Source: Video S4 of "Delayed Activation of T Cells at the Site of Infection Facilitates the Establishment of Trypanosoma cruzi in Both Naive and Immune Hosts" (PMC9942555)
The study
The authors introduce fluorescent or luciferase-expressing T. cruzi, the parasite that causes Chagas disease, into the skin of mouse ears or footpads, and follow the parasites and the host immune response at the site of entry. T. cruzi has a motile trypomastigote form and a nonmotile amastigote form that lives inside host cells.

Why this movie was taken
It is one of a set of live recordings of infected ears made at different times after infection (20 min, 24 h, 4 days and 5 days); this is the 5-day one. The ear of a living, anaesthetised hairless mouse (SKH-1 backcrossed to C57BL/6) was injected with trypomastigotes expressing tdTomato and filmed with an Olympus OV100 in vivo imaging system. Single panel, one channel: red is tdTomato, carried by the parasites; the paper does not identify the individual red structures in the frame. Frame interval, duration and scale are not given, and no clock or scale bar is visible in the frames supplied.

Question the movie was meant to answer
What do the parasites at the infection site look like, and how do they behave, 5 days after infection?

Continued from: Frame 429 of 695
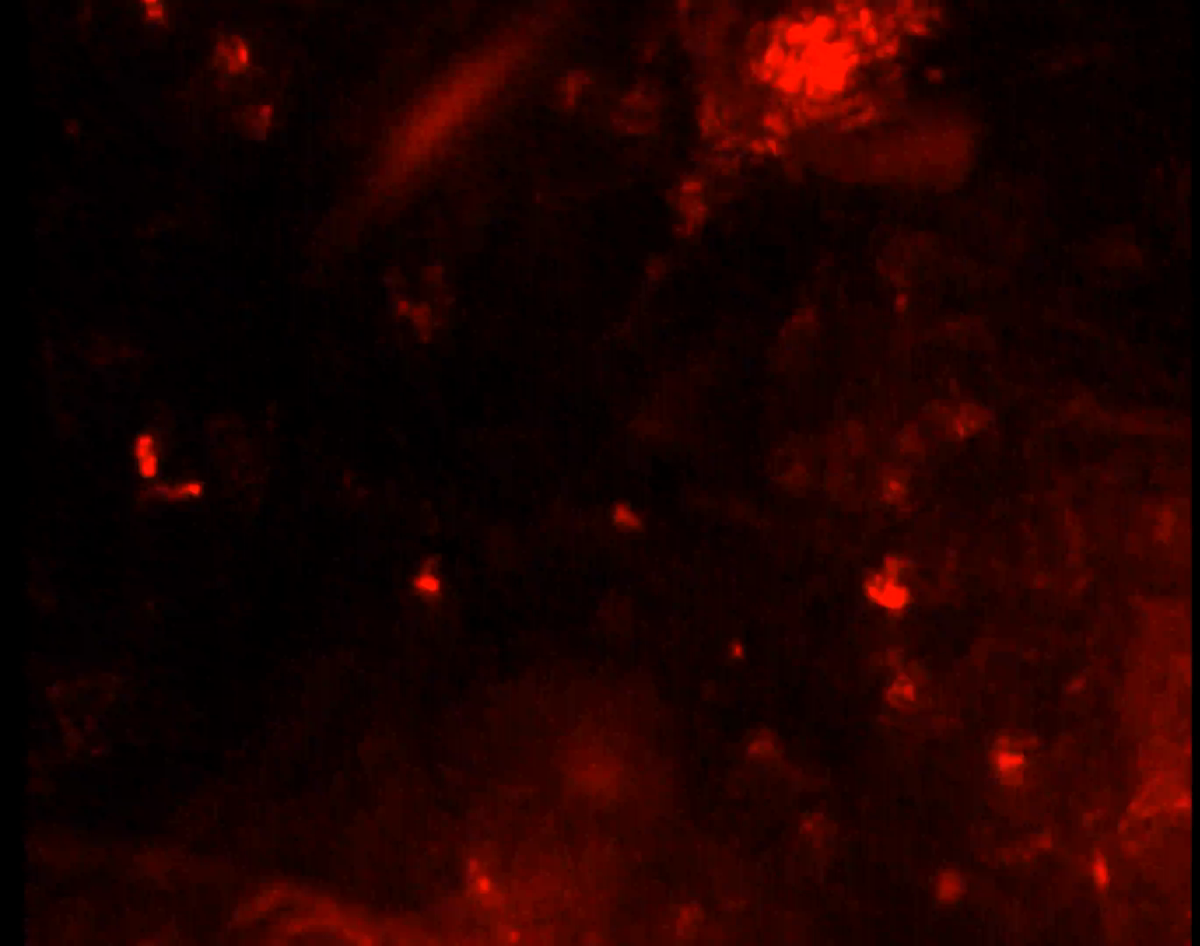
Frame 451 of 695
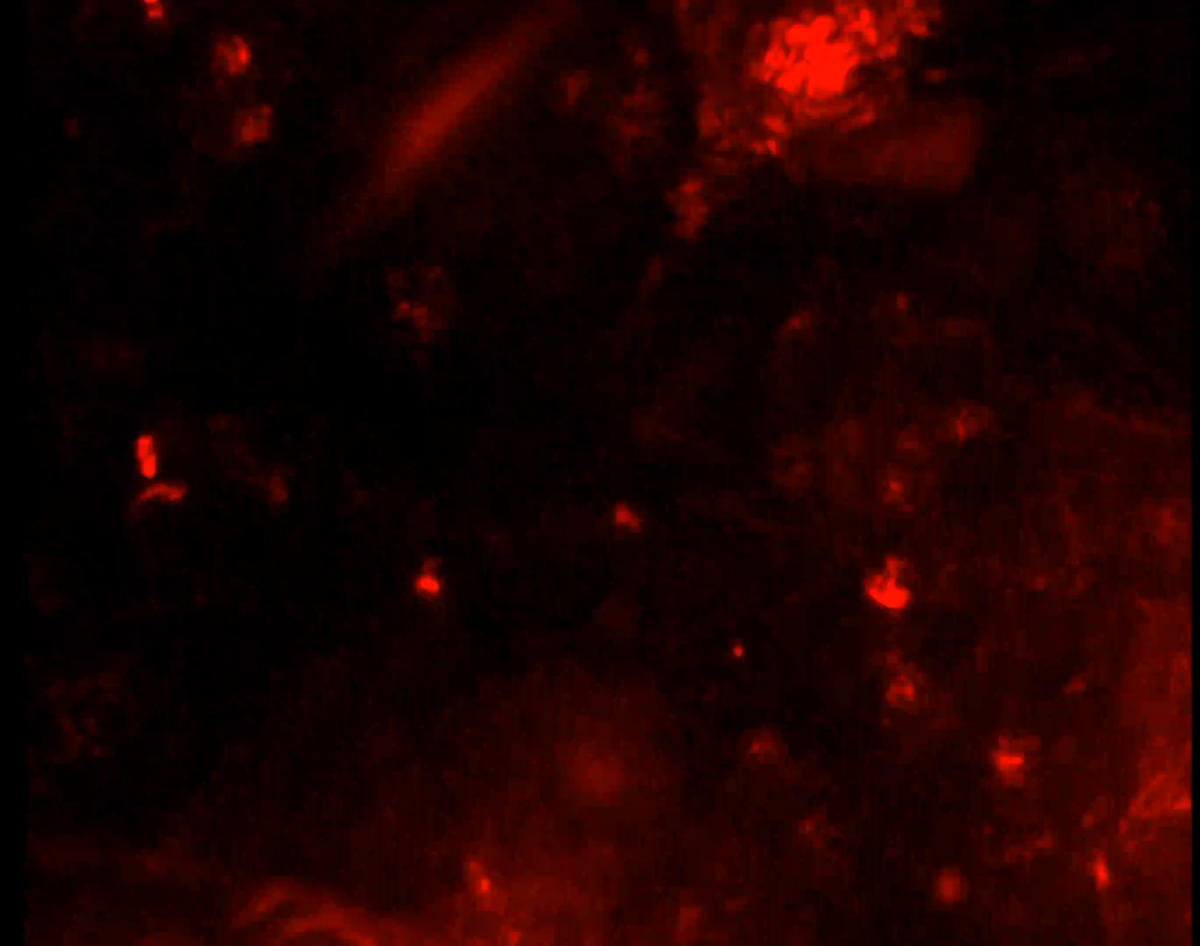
The trypomastigote-like parasite again holds back, then pushes forward and bends. Its bright rear is almost fixed at first while the body takes on a slight wave. The rear then advances by roughly a quarter of a body length, and the thin front curves down and away from the two-lobed body, arching the whole cell. The two-lobed body neither moves nor deforms. The parasite is therefore probably skirting it, or passing at another depth, which weakens the idea that this slow phase was the start of attachment or entry. A flagellum pulling the front along a curved gap in the matrix would explain the bend, but remains unresolved.

Behind it, the faint patch is still in place, and a brighter spot now appears at its far end. The spot is new while the patch is not, so a mobile host cell, perhaps a leukocyte carrying parasite material, may be passing a fixed structure, though its identity is unknown. The established clusters stay put.

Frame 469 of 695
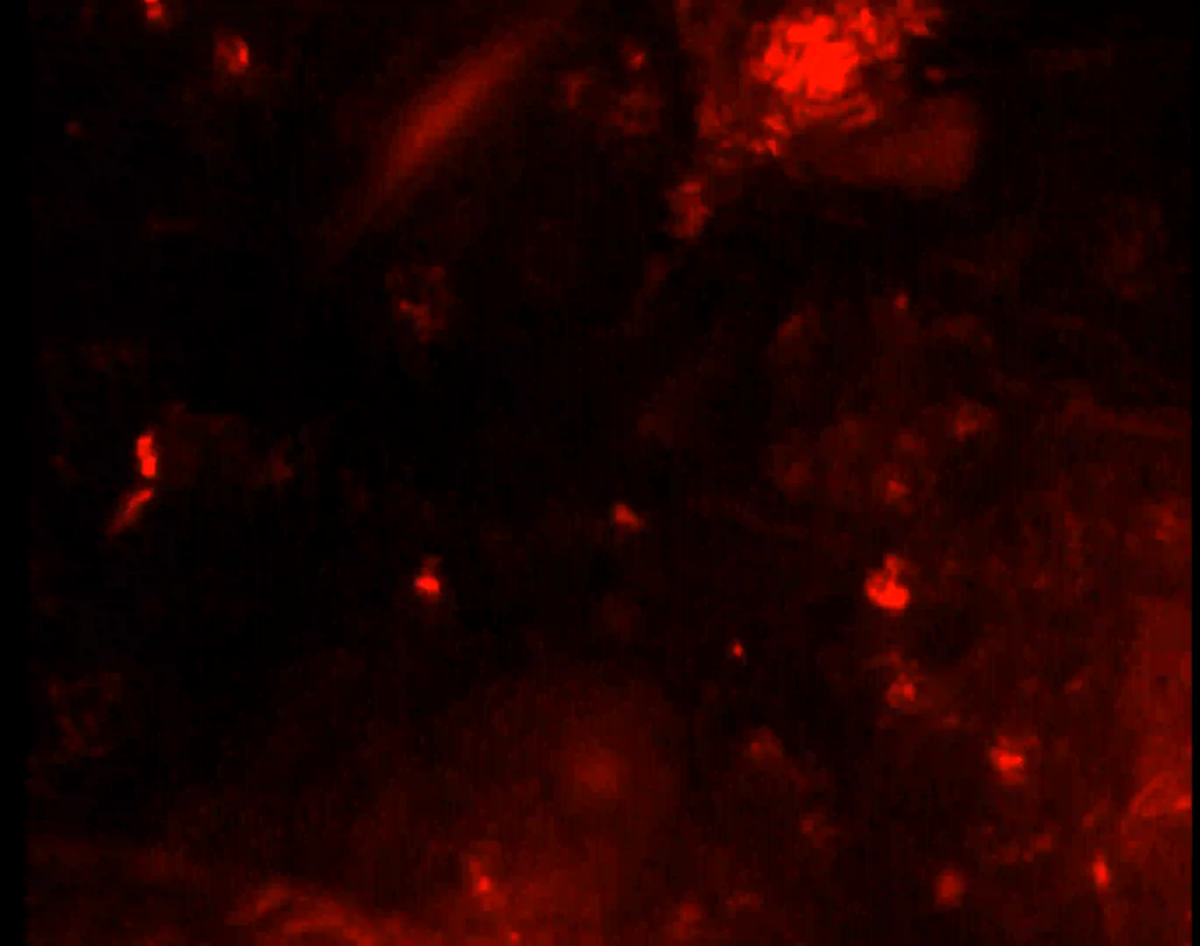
The trypomastigote-like parasite rounds the lower end of the two-lobed body and heads away, completing the turn begun by its front. It slides along its arch by about half a body length. The thin front runs down and to the left, and the bright rear follows into the space the middle of the body had occupied, so the arch opens into a nearly straight blade. Having approached going up and left, the cell has now bent back on itself. The two-lobed body stays put, so contact, if there was any, did not lead to visible entry or capture. A flagellum pulling through a curved gap in the matrix still fits best.

The parasite gathers speed from one exposure to the next as it clears the two-lobed body, so the long creep ends in a real acceleration, as if the front had found an easier path. The bright spot beside the faint patch and the patch at the upper left both dim over the same span, but the faint patch itself remains and the established clusters hold still and sharp.

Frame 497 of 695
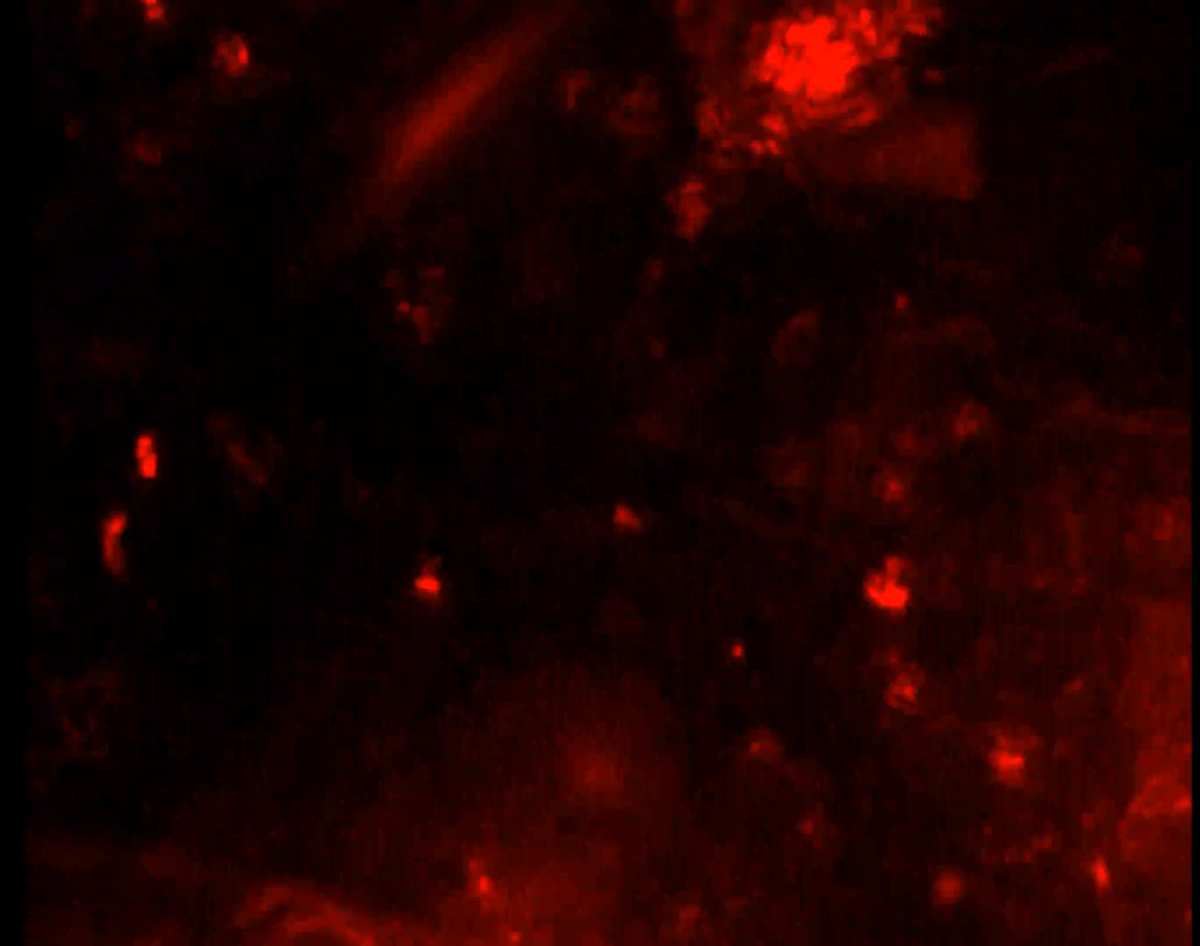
The trypomastigote-like parasite pulls clear of the two-lobed body and keeps turning. It moves throughout: its front bends from down-left to straight down while the bright rear follows, for a gain of a little over half a body length. It ends as a shallow C with its front starting to curl rightward, and a dark gap now separates the pair. Any contact was therefore passing, with no lasting attachment or entry, and the two-lobed body is neither dragged nor reshaped.

The parasite has turned in the same sense since it came up to that body, and now heads roughly back the way it came. A curved gap in the matrix could guide it, but an asymmetric flagellar beat bending a flexible cell could produce the same loop; this movie cannot separate them.

A diffuse glow that had spread between the two-lobed body and the faint patch clears, leaving the patch in its usual slanting outline, and a dim upper-left patch reappears at the end. Host cells moving through the focal plane are the likelier cause, since the established clusters stay put and keep their sharpness.

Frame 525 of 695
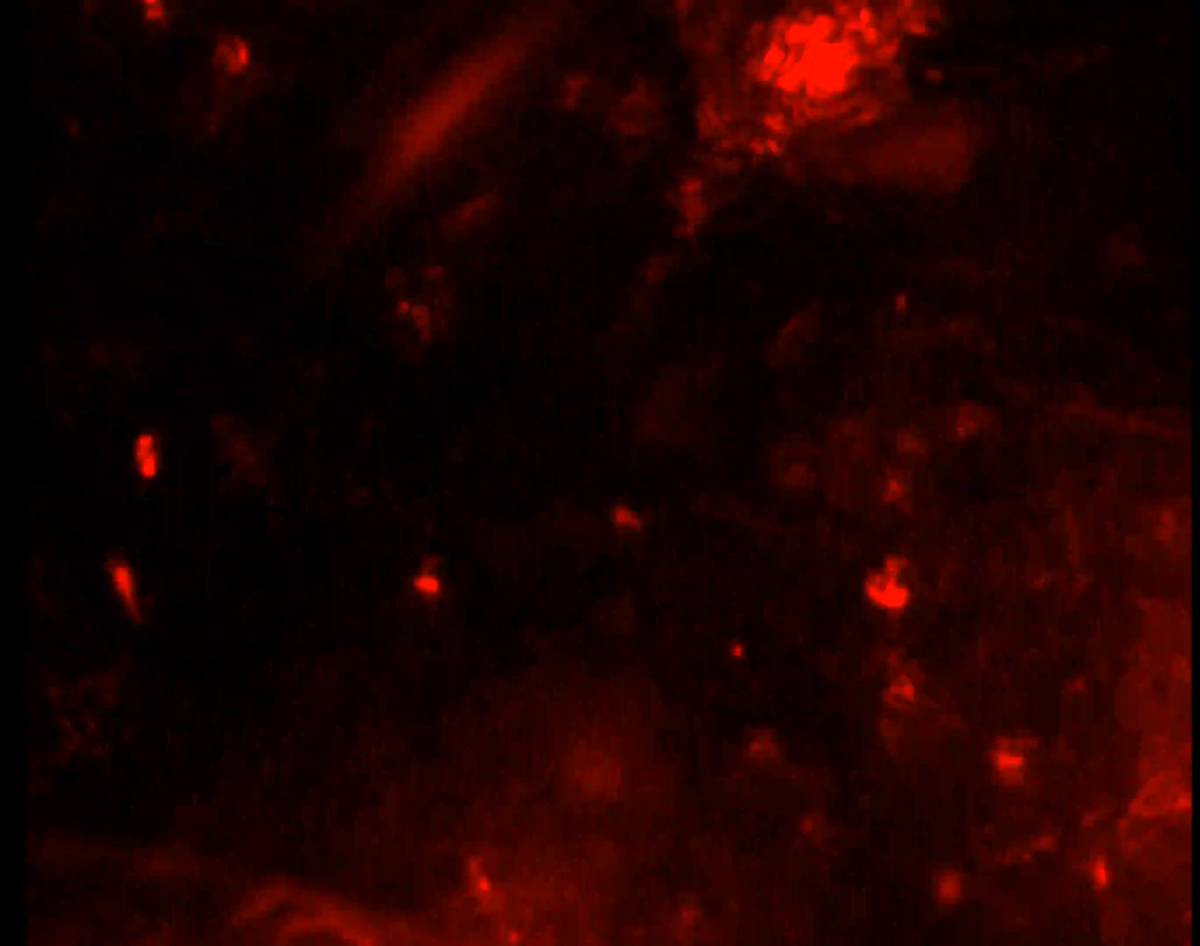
The trypomastigote-like parasite leaves its loop and heads back into the tissue it came from, its course now almost reversed. Still curved like a shallow C at the start, it slides its hooked rear around the bend while the tapered front points down and to the right. It keeps moving and gains about two thirds of a body length, widening the gap from the two-lobed body. The cell straightens as it leaves, so the C was a temporary bend of a flexible body. Its thin end still leads, so the parasite has turned around rather than backed out. Regaining a straight course suggests that it was deflected locally, or that its flagellar beat changed, rather than being locked into circling. Both remain guesses because the flagellum and matrix are unresolved.

Late on, a dim, elongated body appears beside the blurred spindle and shifts up and to the right. It could be a second motile parasite or a host cell carrying parasite material; the bright clusters keep their sharpness, so a general focus change is less likely. The two-lobed body and established clusters stay put.

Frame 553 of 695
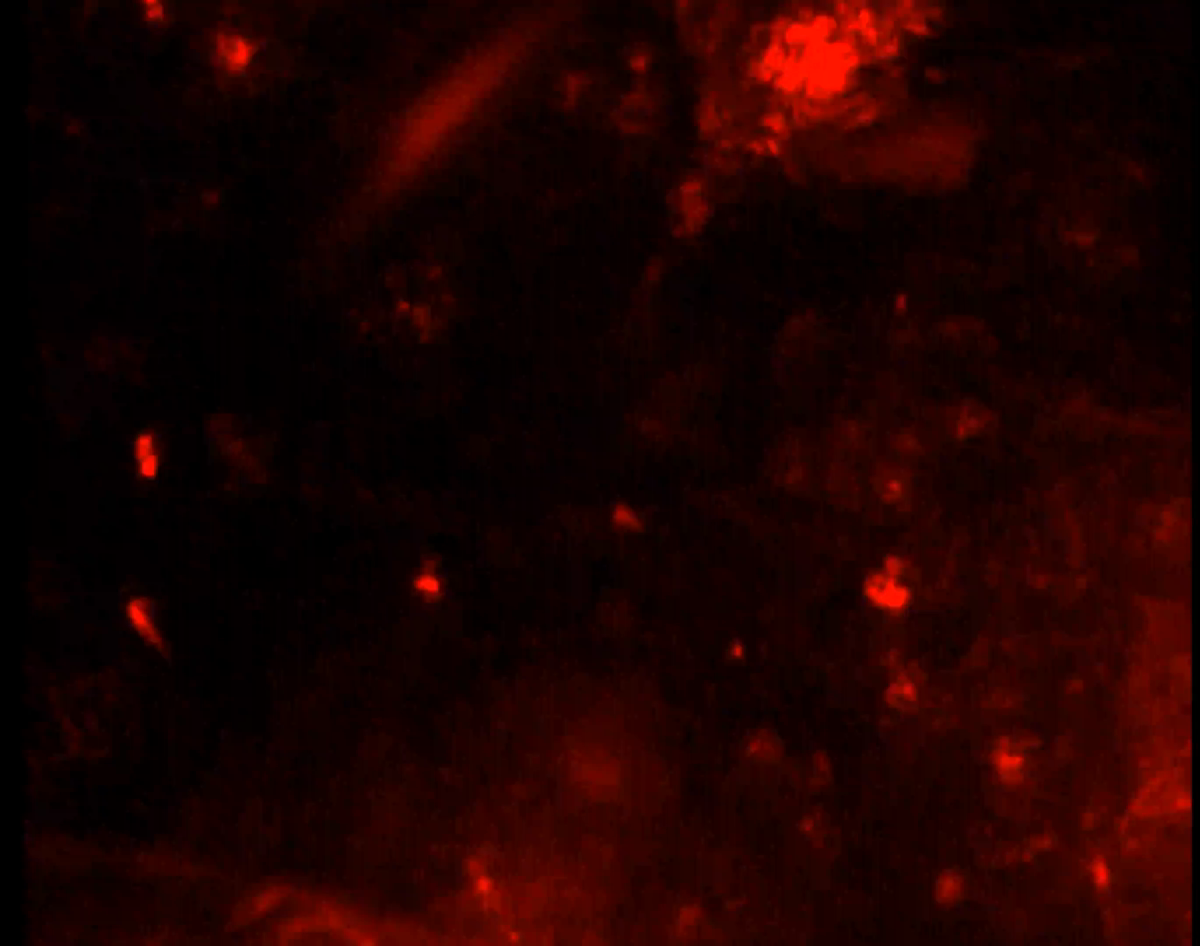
The trypomastigote-like parasite keeps retreating from the two-lobed body. It advances about six tenths of a body length without stopping, a little faster in the first half than in the second. Its tapered front swings a little further right, and the brighter rear follows into the same line. The cell stays nearly straight, which further weakens the idea that its beat was locked into circling. A flagellum pulling from the thin front still fits, probably through looser matrix than at the stall, but neither is resolved.

The dim body beside the blurred spindle shifts slightly further up and to the right, then fades. It was seen too briefly to call it a second motile parasite; a host cell crossing the focal plane would look the same. The faint granular group below the spindle keeps its place while its bright points rearrange and spread. Parasites shifting inside a moving host cell could do this, but so could a small depth change there. The two-lobed body and brighter clusters stay put.

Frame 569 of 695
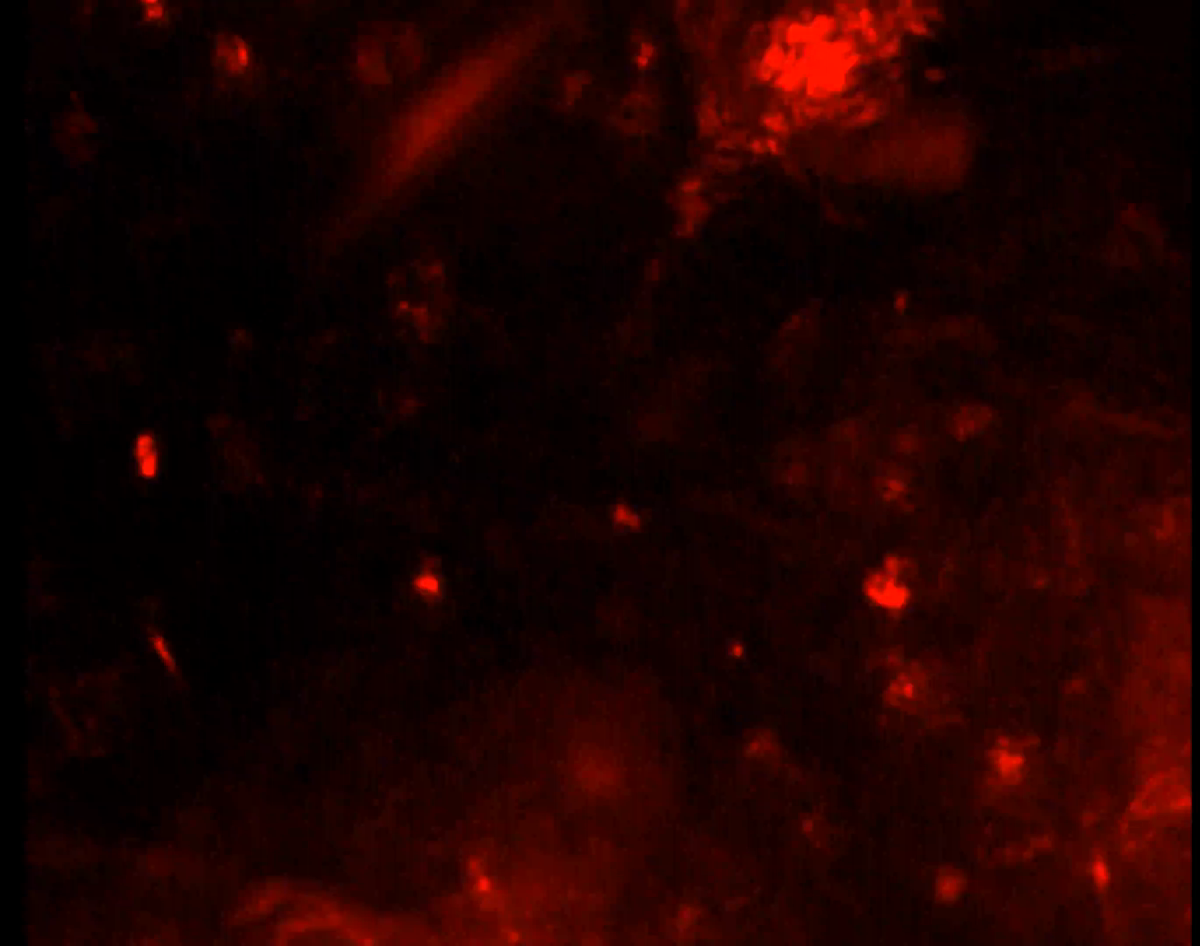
The trypomastigote-like parasite keeps retreating along the same down-and-right course, gaining about half a body length at a steady, fairly brisk pace, with the brighter rear following the thin front. As it moves, it narrows from a leaf to a thin, nearly straight blade, as it did earlier in the movie. A flattened cell rolling edge-on would explain this best, and African trypanosomes in other work rotate about their long axis as they swim (PMC3499580); partial loss of focus could add to it. The smooth advance fits a flagellum, unresolved here, pulling through matrix that resists less than at the stall.

The granular group below the spindle loses its outlying points and looks compact again, so its earlier spreading was probably not parasites dispersing. Other faint patches appear or dim in widely separated places, as such patches have throughout the movie. The bright clusters stay sharp meanwhile, so separate host cells passing in and out of the focal plane explain these changes better than one depth or contrast change. The two-lobed body and bright clusters stay put.

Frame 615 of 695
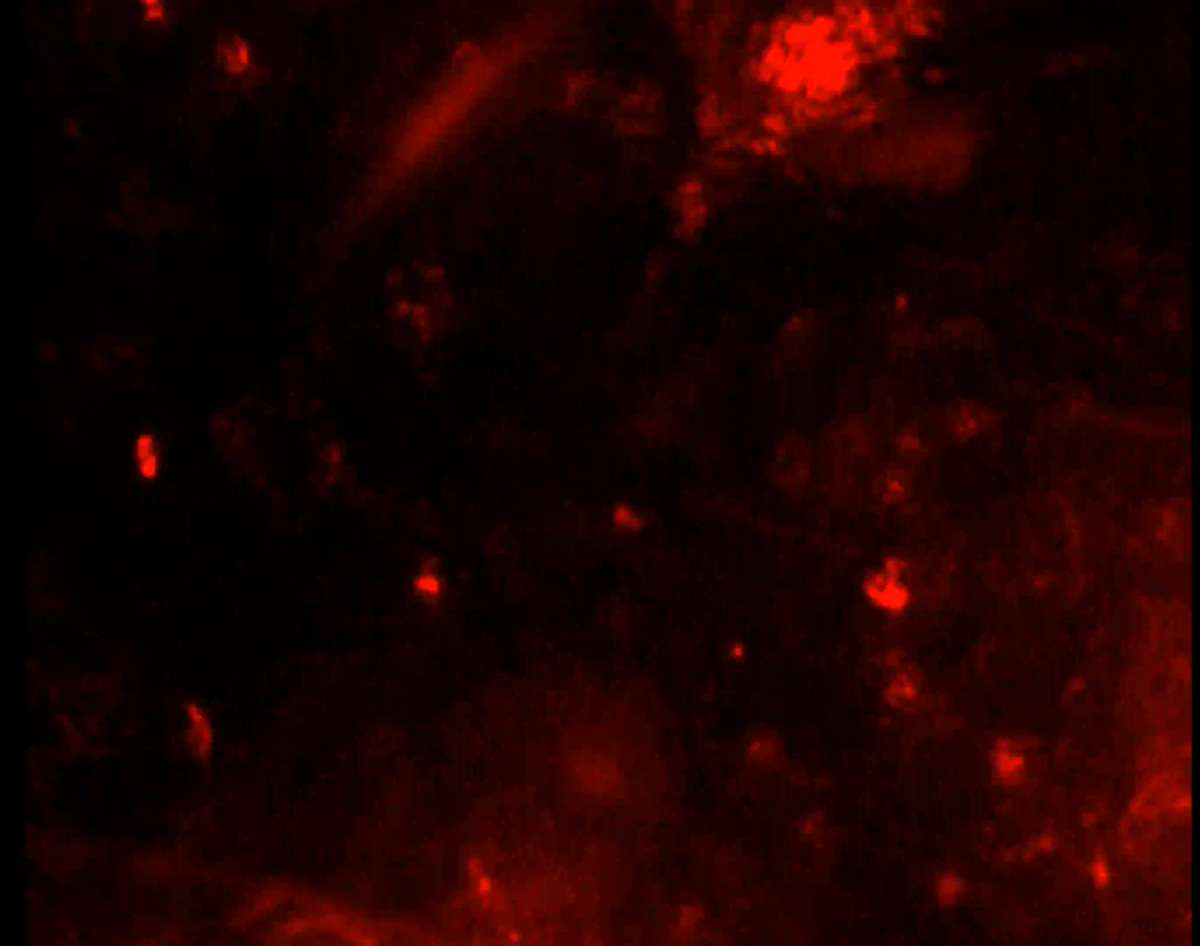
The trypomastigote-like parasite keeps up its retreat, covering about one and a third body lengths in three phases: a quick slide at the start, a slower glide, then a stronger push at the end. During the slow phase its faint front broadens and bends downward. The bright rear then follows into that bend, so the course turns from down-right to almost straight down. The thin blade ends as a wider, curved leaf. This return of width supports a flattened cell rolling over, though a better focal position could add to it. The bend comes before the final push, which fits a front-mounted flagellum, still unresolved, redirecting the cell at a tight spot and then pulling it through. Unlike its earlier stalls, the parasite never stops here.

A compact spot near the top mass vanishes early on, and a dim one appears to the right of the two-lobed body. Both changes are abrupt and local while the rest of the field stays sharp, so host cells carrying parasite material, moving through the focal plane, are the likelier explanation. The two-lobed body and the bright clusters stay put, as expected of settled parasites.

